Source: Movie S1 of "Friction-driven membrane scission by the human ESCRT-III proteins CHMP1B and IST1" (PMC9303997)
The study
The authors rebuild a membrane-remodelling system from purified parts, without cells. They pull thin membrane tubes (nanotubes) from giant unilamellar vesicles (GUVs) using optical tweezers, and test what the human ESCRT-III proteins CHMP1B and IST1, and the ATPases VPS4B and spastin, do to the tubes.

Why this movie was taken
It is the protein-free control for the tube-pulling experiments. A GUV (egg PC, 40% DOPS, traces of biotinylated and fluorescent lipid) is held by suction on a glass pipette; a streptavidin-coated bead, about 1.6 µm, is held in an optical trap. The nanotube forms between GUV and bead after brief contact and separation, and is moved back and forth along its axis at more than 25 µm/s (0.2 pN/nm, probably the trap stiffness). Magenta is membrane lipid (DOPE-ATTO488, confocal); grey appears to be transmitted light. Single panel; printed clock 0 to 9 s, played in real time. The scale bar is unlabelled, probably 10 µm as in the matching figure. The paper does not mention the second vesicle in view.

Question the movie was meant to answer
How does a membrane tube without a protein coat respond to rapid, repeated axial movement?

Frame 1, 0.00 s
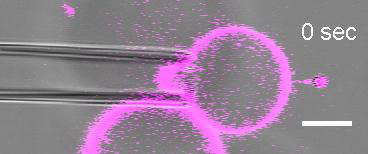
A bare lipid bilayer is being held under tension, with a thin tube already drawn from it and no protein bound. The giant vesicle serves as a membrane reservoir. Suction draws part of it into the pipette as a short tongue, and this sets the tension of the whole bilayer. Biotinylated lipids stick to the streptavidin bead, so separating bead and vesicle pulls out a nanotube. From other work, such tubes are typically tens of nanometres wide: tension narrows them, bending stiffness resists narrowing, and lipid flows freely between tube and vesicle. The DOPS makes the membrane negatively charged, which should favour binding of ESCRT-III proteins in the companion experiments.

Rapid axial movement will test two things: whether pulling alone can break the tube, and whether lipid enters and leaves fast enough for it to lengthen and shorten while staying taut. In another system, BAR-protein coats rub against the lipid flowing beneath them, so pulling raises tension until the tube is severed, while bare tubes survived pulls of up to about 20 µm/s (PMC5576516). A rigid coat might also make a shortened tube buckle.

At the start, the lipid dye outlines a round, apparently taut vesicle about 20 µm across (taking the bar as 10 µm), with its tongue in the pipette. A straight tube about 4–5 µm long joins it to the bead, fainter near the vesicle; at this scan quality, that does not establish a difference in radius. The neighbouring vesicle touches or overlaps the held one, but no membrane connection can be inferred.

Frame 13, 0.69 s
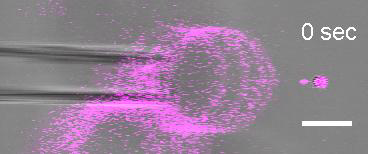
The membrane tube is probably now being stretched by its first fast pull. The held vesicle and pipette stay nearly still for about half a second, then move away from the bead, which remains fixed. The neighbouring vesicle and debris shift too, so the stage or chamber is probably moving. The vesicle's outline becomes grainy because it moves during the scan; this is not evidence of bilayer rupture.

The gap between vesicle and bead widens from about 4–5 to roughly 7 µm. If the tube spans it, lipid must flow from the vesicle, but a tube tens of nanometres wide needs under 1 µm² of extra membrane, trivial for this reservoir. The bead need not visibly move either: at 0.2 pN/nm, a 10 pN pull shifts it only 50 nm.

A lipid-rich spot remains beside the bead, but the connection toward the vesicle, faintly visible early in the pull, can no longer be traced. It may be too thin and fast-moving to detect, so continuity is unproven here.

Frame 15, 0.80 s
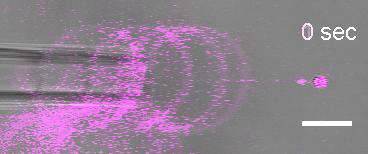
The nanotube is lengthening as the vesicle and pipette keep moving away from the fixed bead, and the bilayer appears to supply the lipid without the tube breaking. A faint, straight lipid line can be traced again, though patchily, from vesicle to bead; this makes the detection problem I suggested earlier more likely than a break. The gap has grown from about 7 to at least 13 µm in about 0.1 s, roughly 50 µm/s. The overlapping vesicle outlines are probably successive positions blended during the scan, so these values are approximate.

For a tube tens of nanometres wide, the extra length needs only about 1–2 µm² of membrane, around 0.1% of the vesicle's area. The lipid-rich spot moves only about 0.5 µm from the bead, far less than if it were on a tube stretching evenly. This suggests lipid enters mainly from the vesicle end, although the spot's attachment is unproven. The straight line fits a taut, uncoated tube; pushing has not yet been tested.

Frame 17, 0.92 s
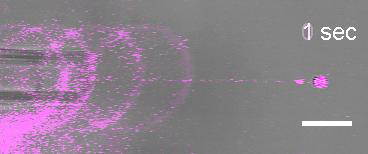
The nanotube keeps lengthening, and faster, as the vesicle retreats. A faint, straight lipid line still runs patchily to the lipid spot near the bead, strengthening the case for an intact tube. The gap grows from about 13 to at least 24 µm in 0.12 s, roughly 90 µm/s. The line continues through the outermost vesicle outline toward an inner one, so the outer outline is probably an older blended position, and the true tube and my earlier 13 µm are probably longer.

The lipid spot shifts only about 0.4 µm while the tube nearly doubles. That again suggests new lipid enters at the vesicle end rather than all parts of the tube stretching equally, provided the spot sits on the tube. A fluid, uncoated bilayer should permit this with little resistance. The bead shows no clear displacement; at 0.2 pN/nm, that probably limits the pull to a few tens of piconewtons. Shortening remains untested.

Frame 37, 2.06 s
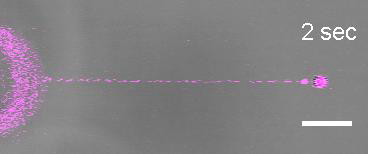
The nanotube survives the fastest stretch so far, reaches its greatest length and then begins to shorten, with no sign of breaking or buckling. Around 1.0 s the vesicle retreats at roughly 150 µm/s, about six times the stated 25 µm/s, then slows, so the tube grows from at least 24 µm to about 61 µm by 1.5 s. After a brief turnaround the vesicle comes back, and the gap falls to about 53 µm, closing at roughly 30 µm/s at the end. Lipid flow from the vesicle therefore keeps up well enough that fast pulling alone does not sever a bare tube.

The lipid line runs nearly straight from vesicle to bead in both directions, so tension probably pulls surplus lipid back into the vesicle about as fast as the ends approach. A tube tens of nanometres wide and 61 µm long holds only about 10 µm² of membrane, around 1% of the vesicle. This is the first evidence of easy shortening, but modest so far.

The lipid spot creeps about 1 µm toward the bead during both lengthening and shortening, so it does not track tube length. Its earlier outward shift may have been drag from the fast pull, now relaxing. In other bare tubes, force also fluctuates during fast pulses and settles quickly once pulling stops (PMC5576516), but no force is shown here.

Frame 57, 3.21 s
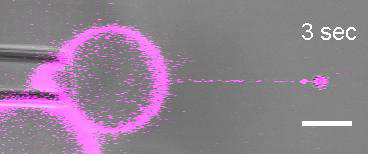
The tube is now shortening substantially, giving its surplus membrane back to the vesicle without slackening. As the vesicle returns toward the bead, the gap falls from about 53 to 29 µm, less than half its maximum. It closes at roughly 30 µm/s at first, then slows to about 15 µm/s. The lipid line stays straight throughout, with no visible bend, coil or break, which strengthens the earlier, modest evidence for easy shortening. Membrane tension probably draws lipid into the vesicle as fast as the ends approach, as expected for a fluid bilayer without a rigid coat.

The lipid spot barely moves relative to the bead. Even shortening along the whole tube should have brought it almost 1 µm closer, so if it sits on the tube, lipid is leaving mainly at the vesicle end.

The vesicle is round and its tongue remains in the pipette, so the reservoir is intact. The few square micrometres returned would lengthen the tongue by only about half a micrometre, too little to judge here.

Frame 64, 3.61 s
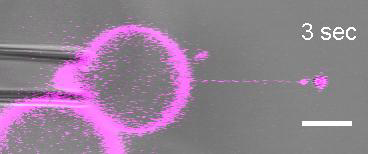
The tube keeps retracting into the vesicle, but this stretch tests it more gently. The gap falls from about 29 to 24 µm in 0.4 s, averaging roughly 12 µm/s. That is slower than the earlier return and below the stated 25 µm/s, so it adds little about the limits of lipid flow. The lipid line stays straight from vesicle to the spot near the bead, without sag or coiling, so membrane tension is probably still taking up the slack. For a tube tens of nanometres wide, that means returning under 1 µm² of bilayer.

The lipid spot holds its place, but even uniform shortening would move it only about 0.3 µm, so this interval cannot show where lipid leaves.

A small lipid-rich body beside the vesicle looks sharper. It was already present as a faint smear and lies about 5 µm off the tube axis, so it is probably a small vesicle or lipid fragment rather than membrane shed by the shortening tube.

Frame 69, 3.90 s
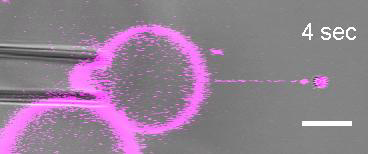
The tube goes on retracting into the vesicle at the same gentle pace, still under enough tension to stay straight. The gap closes from about 24 to 21 µm in 0.3 s, again roughly 12 µm/s, and the lipid line shows no sag, coil or break. The bare bilayer probably returns only about half a square micrometre to the vesicle, so this is another easy test. The line looks more continuous near the vesicle and patchier toward the bead, but such a weak signal cannot show a difference in radius or lipid density.

The small off-axis lipid body moves about 3 µm with the vesicle, pipette and neighbouring vesicle, so the chamber fluid is probably carrying it. The spot near the bead stays put as that fluid passes, so something must hold it: the tube or the bead. This strengthens the case for attachment without showing which, so whether lipid leaves mainly at the vesicle end remains conditional.

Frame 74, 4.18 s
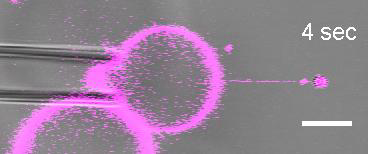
The bare tube keeps giving membrane back to the vesicle while staying taut. The gap closes from about 21 to 18 µm in 0.28 s, roughly 11 µm/s, so the pace is unchanged and this remains a gentle test of lipid flow. The tube is now less than a third of its maximum length and still shows no sag or coil. The lipid line is also more continuous than before, which argues against any lasting break and suggests the earlier patchiness was mostly weak detection.

The lipid spot still sits about 2 µm from the bead. Since 2.06 s the gap has shrunk about threefold, and uniform shortening would have brought the spot more than 1 µm closer. If it is on the tube, lipid must be leaving mainly at the vesicle end; if the bead holds it, this says nothing.

The off-axis lipid body lags slightly behind the vesicle and drifts further from the tube axis, as expected for a free particle pushed aside by fluid.

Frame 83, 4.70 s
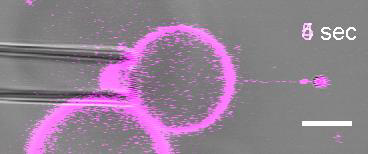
The bare tube is still retracting into the vesicle, but now more slowly. The gap closes from about 18 to 15 µm in just over half a second, roughly 5 µm/s, or less than half the previous pace. At this speed, a tube tens of nanometres wide has to return only about half a square micrometre of bilayer. Its staying straight therefore shows that membrane tension still takes up slack, but says little about rapid shortening.

The lipid line looks more continuous at first, then fainter and broken into dashes. Slack would more likely make the tube sag or waver, and neither is visible, so the dimming probably reflects weak detection or a slight focus shift rather than rupture or narrowing.

The off-axis lipid body fades beside the vesicle, probably by drifting out of the focal plane; nothing shows it fusing. The spot near the bead stays put, but this small change cannot reveal where lipid leaves.

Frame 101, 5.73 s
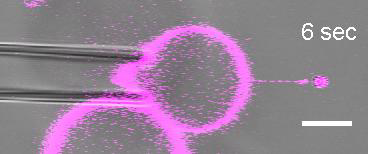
The tube nearly stops retracting, then gives back membrane again as the vesicle resumes its approach. The gap closes from about 15 to 12 µm in 1.03 s. Movement is slow until about 5.4 s, then reaches roughly 9 µm/s at the end, still well below the stated 25 µm/s. The lipid line stays straight and becomes more continuous after 5.4 s without any renewed lengthening. This supports weak detection, rather than a break, as the cause of the earlier dashes.

The lipid spot looks smaller and more drawn out along the line, though a focus shift could explain that. It does not settle whether lipid leaves only at the vesicle end.

The tongue changes from a rounded cap to a more pointed shape as the vesicle tapers toward the pipette mouth. The tube returns only about half a square micrometre of bilayer, too little to cause this. Lower tension, contact with the glass or a different optical section are possible explanations. The tube nevertheless remains taut.

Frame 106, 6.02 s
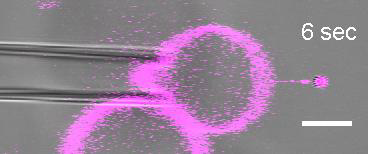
The bare tube is giving membrane back faster again as the vesicle speeds toward the bead, and it still does not slacken. The gap closes from about 12 to 8 µm in 0.29 s, accelerating from roughly 10 to nearly 20 µm/s. The moving scan broadens the vesicle's leading rim, so these values are approximate. This is the quickest shortening since the early return, though still below the stated 25 µm/s.

The lipid line stays straight, with no sag or coil. It briefly disappears next to the vesicle, then reaches it again without being re-pulled, so a detection gap is more likely than a break. Membrane tension probably reels the surplus into the vesicle, under half a square micrometre for a tube tens of nanometres wide.

The lipid spot remains roughly 2 µm from the bead while the gap shrinks by a third. Uniform shortening should have moved it about 0.7 µm, so if it sits on the tube, lipid is leaving mainly at the vesicle end.

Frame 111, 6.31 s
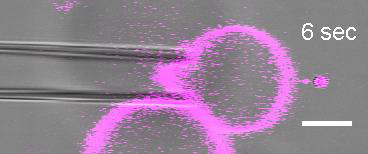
The bare tube gives back more than half of its remaining length and still does not slacken. The vesicle closes the gap from about 8 to 3.5 µm in 0.29 s, a little faster at first, averaging roughly 15 µm/s. The tube is now only about 6% of its greatest length, yet the lipid line shows no bend or coil. Membrane tension has apparently drawn nearly all of the pulled bilayer back into the vesicle, as expected if no rigid coat hinders lipid flow. This speed is still below the stated 25 µm/s.

The lipid spot becomes rounder, and faint line is visible on both sides of it, which favours its sitting on the tube, perhaps as a small membrane bulge. It stays about 1.5 µm from the bead, whereas uniform shortening would have brought it some 0.8 µm closer. This is the clearest support so far for lipid leaving mainly at the vesicle end, unless the spot is anchored. The tongue looks pointed again without a clear length change.

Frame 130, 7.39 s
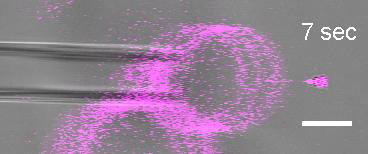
The system finishes one cycle and starts the next: nearly all the tube goes back into the vesicle, then a fast pull draws membrane out again. The vesicle closes the last 3.5 µm by about 6.65 s and sits against, or within about half a micrometre of, the bead for roughly 0.4 s. It stays round, with no slack membrane gathering beside it, so the bilayer has apparently reabsorbed its surplus.

The vesicle then retreats, slowly at first, and by 7.22 s a straight lipid line already joins it to the bead. By 7.39 s the gap is at least 6 µm; if the inner of the two blended outlines is the newer, it is about 13–14 µm, reached at roughly 50 µm/s. The line is interrupted just short of the bead, so continuity is unproven at that moment. Because membrane and streptavidin bead probably touched, this may be the original tube extending or a new one from fresh biotin bonds.

The lipid spot merged with the vesicle rim during contact, and a tapered lipid patch now lies against the bead. That patch may not be the same spot, so it no longer reliably marks where lipid enters.

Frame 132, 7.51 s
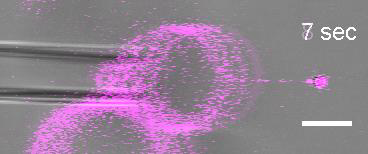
The second pull keeps drawing bilayer out of the vesicle into the tube, which lengthens without an evident break. Both the outer and inner blended vesicle outlines retreat about 4 µm in 0.12 s, roughly 35 µm/s. That is above the stated 25 µm/s but slower than the peak of the first pull. The gap is now at least 10 µm, or closer to 18 µm if the inner outline is the newer. For a tube tens of nanometres wide, this advance needs only about half a square micrometre of lipid.

A straight, dashed lipid line now spans most of the gap that was mostly blank at 7.39 s, leaving a short break next to the bead. A severed tube would probably recoil into the vesicle, so this favours a continuous tube with weak detection. It cannot distinguish the original tube from a new one.

The lipid patch against the bead becomes shorter and less tapered instead of being drawn out by the pull. Some of its lipid may have entered the tube, but a focus shift could look the same.

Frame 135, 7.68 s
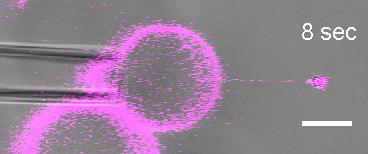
The second pull slows briefly, and the tube stays apparently taut through the slowdown. As the vesicle's outer blended outline fades, the inner one remains, confirming that it was the newer position; the larger gap estimates at 7.39 and 7.51 s were therefore the better ones. The vesicle does not stop: its retreat falls from roughly 40–50 to about 15–20 µm/s for about 0.1 s, with its neighbour and the debris shifting the same way. The clearest outline leaves a gap of 17–18 µm, so the reservoir supplies extra bilayer more slowly here.

A dashed lipid line runs almost straight from the vesicle to about 2–3 µm short of the bead, reaching the vesicle slightly off the earlier tube axis. If the tube had been severed there, tension should probably have drawn its free end into the vesicle by now, so weak detection remains likelier than a break. The lipid patch on the bead hardly changes, and the tongue stays in the pipette, so suction still holds the vesicle.

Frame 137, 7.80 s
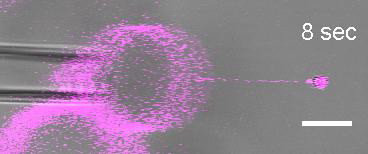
The second pull regains speed, and the vesicle again feeds bilayer into the tube without any sign of a break. The vesicle, pipette and neighbour retreat together by about 5 µm in 0.12 s, roughly 40 µm/s and above the stated 25 µm/s, taking the gap from about 18 to 22–23 µm. For a tube tens of nanometres wide, that costs under 1 µm² of lipid.

The lipid line now runs straight and almost unbroken, and nearly closes the 2–3 µm blank stretch beside the bead. It filled in while the tube was being pulled faster, so the earlier blank was probably weak detection, and a continuous tube is now much better supported. Whether it is the original tube or a new one remains open.

The lipid patch on the bead keeps its shape, so the new bilayer probably comes from the vesicle. The tongue looks longer only because successive positions are blended; feeding the tube would shorten it, if anything.

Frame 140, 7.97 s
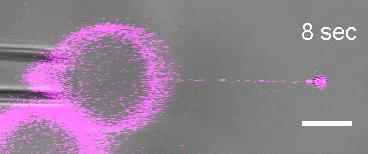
The second pull goes on at about the same fast pace, and the vesicle keeps supplying bilayer to the lengthening tube. Vesicle, pipette and neighbour retreat together from the fixed bead, so the gap grows from about 22 to 28 µm in 0.17 s, roughly 40 µm/s and again above the stated 25 µm/s. A tube tens of nanometres wide needs only about 1 µm² of lipid for this.

The nearly unbroken lipid line turns dashed again but stays straight from near the vesicle to the bead. Its blank stretches change place within hundredths of a second, which fits weak detection; real breaks would more likely widen or recoil.

The lipid patch on the bead again shows no drawing-out, consistent with supply from the vesicle. As the blended outlines clear, the vesicle is round and its tongue short and tapered, supporting the view that the tongue's apparent lengthening at 7.80 s was blending. The reservoir shows no visible depletion.

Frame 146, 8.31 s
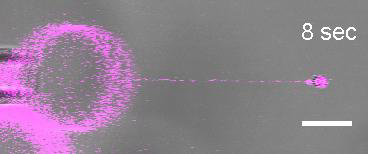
The second pull continues at a gentler pace, and the vesicle still feeds bilayer into the tube without a sign of rupture. Vesicle and pipette retreat together, so the gap grows from about 28 to 36 µm in 0.34 s. That averages roughly 20–25 µm/s, about half the previous rate and slightly below the stated 25 µm/s. For a tube tens of nanometres wide, the extra length takes only 1–2 µm² of lipid.

The dashed lipid line fills in to become nearly continuous from vesicle to bead as the pull slows. It stays straight, adding support for an intact, taut tube with patchy detection. The lipid patch on the bead holds its shape, again consistent with supply from the vesicle.

The tongue's pointed tip becomes rounded, at roughly constant length, before it leaves view. The pointed shape was therefore temporary, which argues against a lasting loss of tension. Scan distortion or a shifted optical section could explain it, although contact with the glass remains possible.

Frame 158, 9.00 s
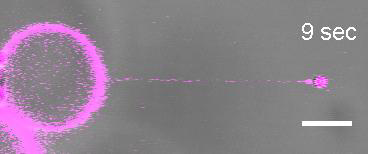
The second pull ends and the bare tube settles at a nearly steady length without breaking. The vesicle retreats at roughly 25 µm/s, taking the gap from about 36 to 42 µm by 8.54 s, then holds almost still. A tube tens of nanometres wide this long holds only about 5–10 µm² of bilayer, under 1% of the vesicle, which stays round. The line stays straight toward the bead, but nearer the vesicle it now ripples by roughly 0.1–0.2 µm and lies slightly off axis. The longer tube of the first pull was straighter, so tension may be lower in this one; sideways drift or scan noise could contribute at this small scale. There is no broad sag or recoil. The line's blank stretches keep changing place, again pointing to weak detection, and the lipid patch beside the bead stays put.

Over the movie, a bare tube lengthens to about 61 µm, returns almost wholly to the vesicle and extends again without lasting rupture or obvious buckling. Free lipid exchange under tension probably explains this. As a control, it shows that fast pulling alone does not sever a bare tube, so scission or bowing of coated tubes would point to the coat. Most of the shortening was slower than 25 µm/s, however, and one contact may have renewed the tube.

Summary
A giant vesicle acts as a lipid reservoir: pipette suction puts its bilayer under tension, and biotin–streptavidin bonds anchor a thin, protein-free tube to the trapped bead. Vesicle and pipette move relative to the fixed bead. After about 0.5 s the vesicle retreats, peaking at roughly 150 µm/s near 1.0 s, and the tube lengthens from 4–5 to about 61 µm by 1.5 s. The vesicle then returns and the tube shortens, at about 30 µm/s at first and mostly 5–20 µm/s later, staying straight until vesicle and bead nearly or actually touch (6.65–7.05 s). A second pull, partly at 35–50 µm/s, lengthens a tube to about 42 µm by 8.54 s; it then holds to 9 s, with slight ripples near the vesicle. A tube tens of nanometres wide would need only about 1% of the vesicle's membrane. Lipid probably flows out as the tube lengthens, and tension draws it back as the tube shortens. The tube's interruptions shift and refill, so they are probably weak detection.

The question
Largely answered for breaking, partly for shortening. A bare tube survives pulls far above 25 µm/s, shortens and lengthens again with no lasting break, coil or broad bend. The frames at 0.92 and 2.06 s bracket the fastest extension and turnaround; 3.21 to 6.31 s show shortening; 7.80 to 9.00 s show re-extension. This supports a fluid membrane that adjusts its length by exchanging lipid with the vesicle, and agrees with other bare tubes, which did not break in repeated pulses of about 20 µm/s (PMC5576516). In contrast, the study's coated-tube movie shows a tube that bows about 3 µm sideways when shortened and is cut when pulled at only 3 µm/s. That fits a coat that hinders lipid flow, though this control cannot show how. There is only one full cycle plus a second pull, and shortening exceeded 25 µm/s only early. Near-contact around 7 s may have replaced the original tube. Radius and force are not shown, and buckling below the resolution limit would be missed.

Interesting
1. From 2.06 to 6.31 s, a lipid spot stays 1.5–2 µm from the bead while the tube shortens more than tenfold. Lipid may leave mainly at the vesicle end, with little flow near the bead. Moderately sure it is on the tube; anchoring to the bead remains possible. Bleaching marks along the tube and tracking them during movement would test this.

2. After contact near 7 s, a tapered lipid patch lies against the bead and persists to 9 s, and the second tube ripples by 0.1–0.2 µm near the vesicle during the final hold. New biotin bonds may have widened the adhesion or started a new tube, perhaps at lower tension. Low confidence, because the old spot, focus, drift or scan noise could explain it. Compare cycles with and without contact, while recording force.

3. The tongue is pointed at some moments, such as 5.73 s, and rounded at 8.31 s. Tension or contact with the glass may vary as the chamber moves. Low confidence, since scan distortion or a shifted section could explain it. Faster, three-dimensional imaging with a tension-sensitive dye could separate these.

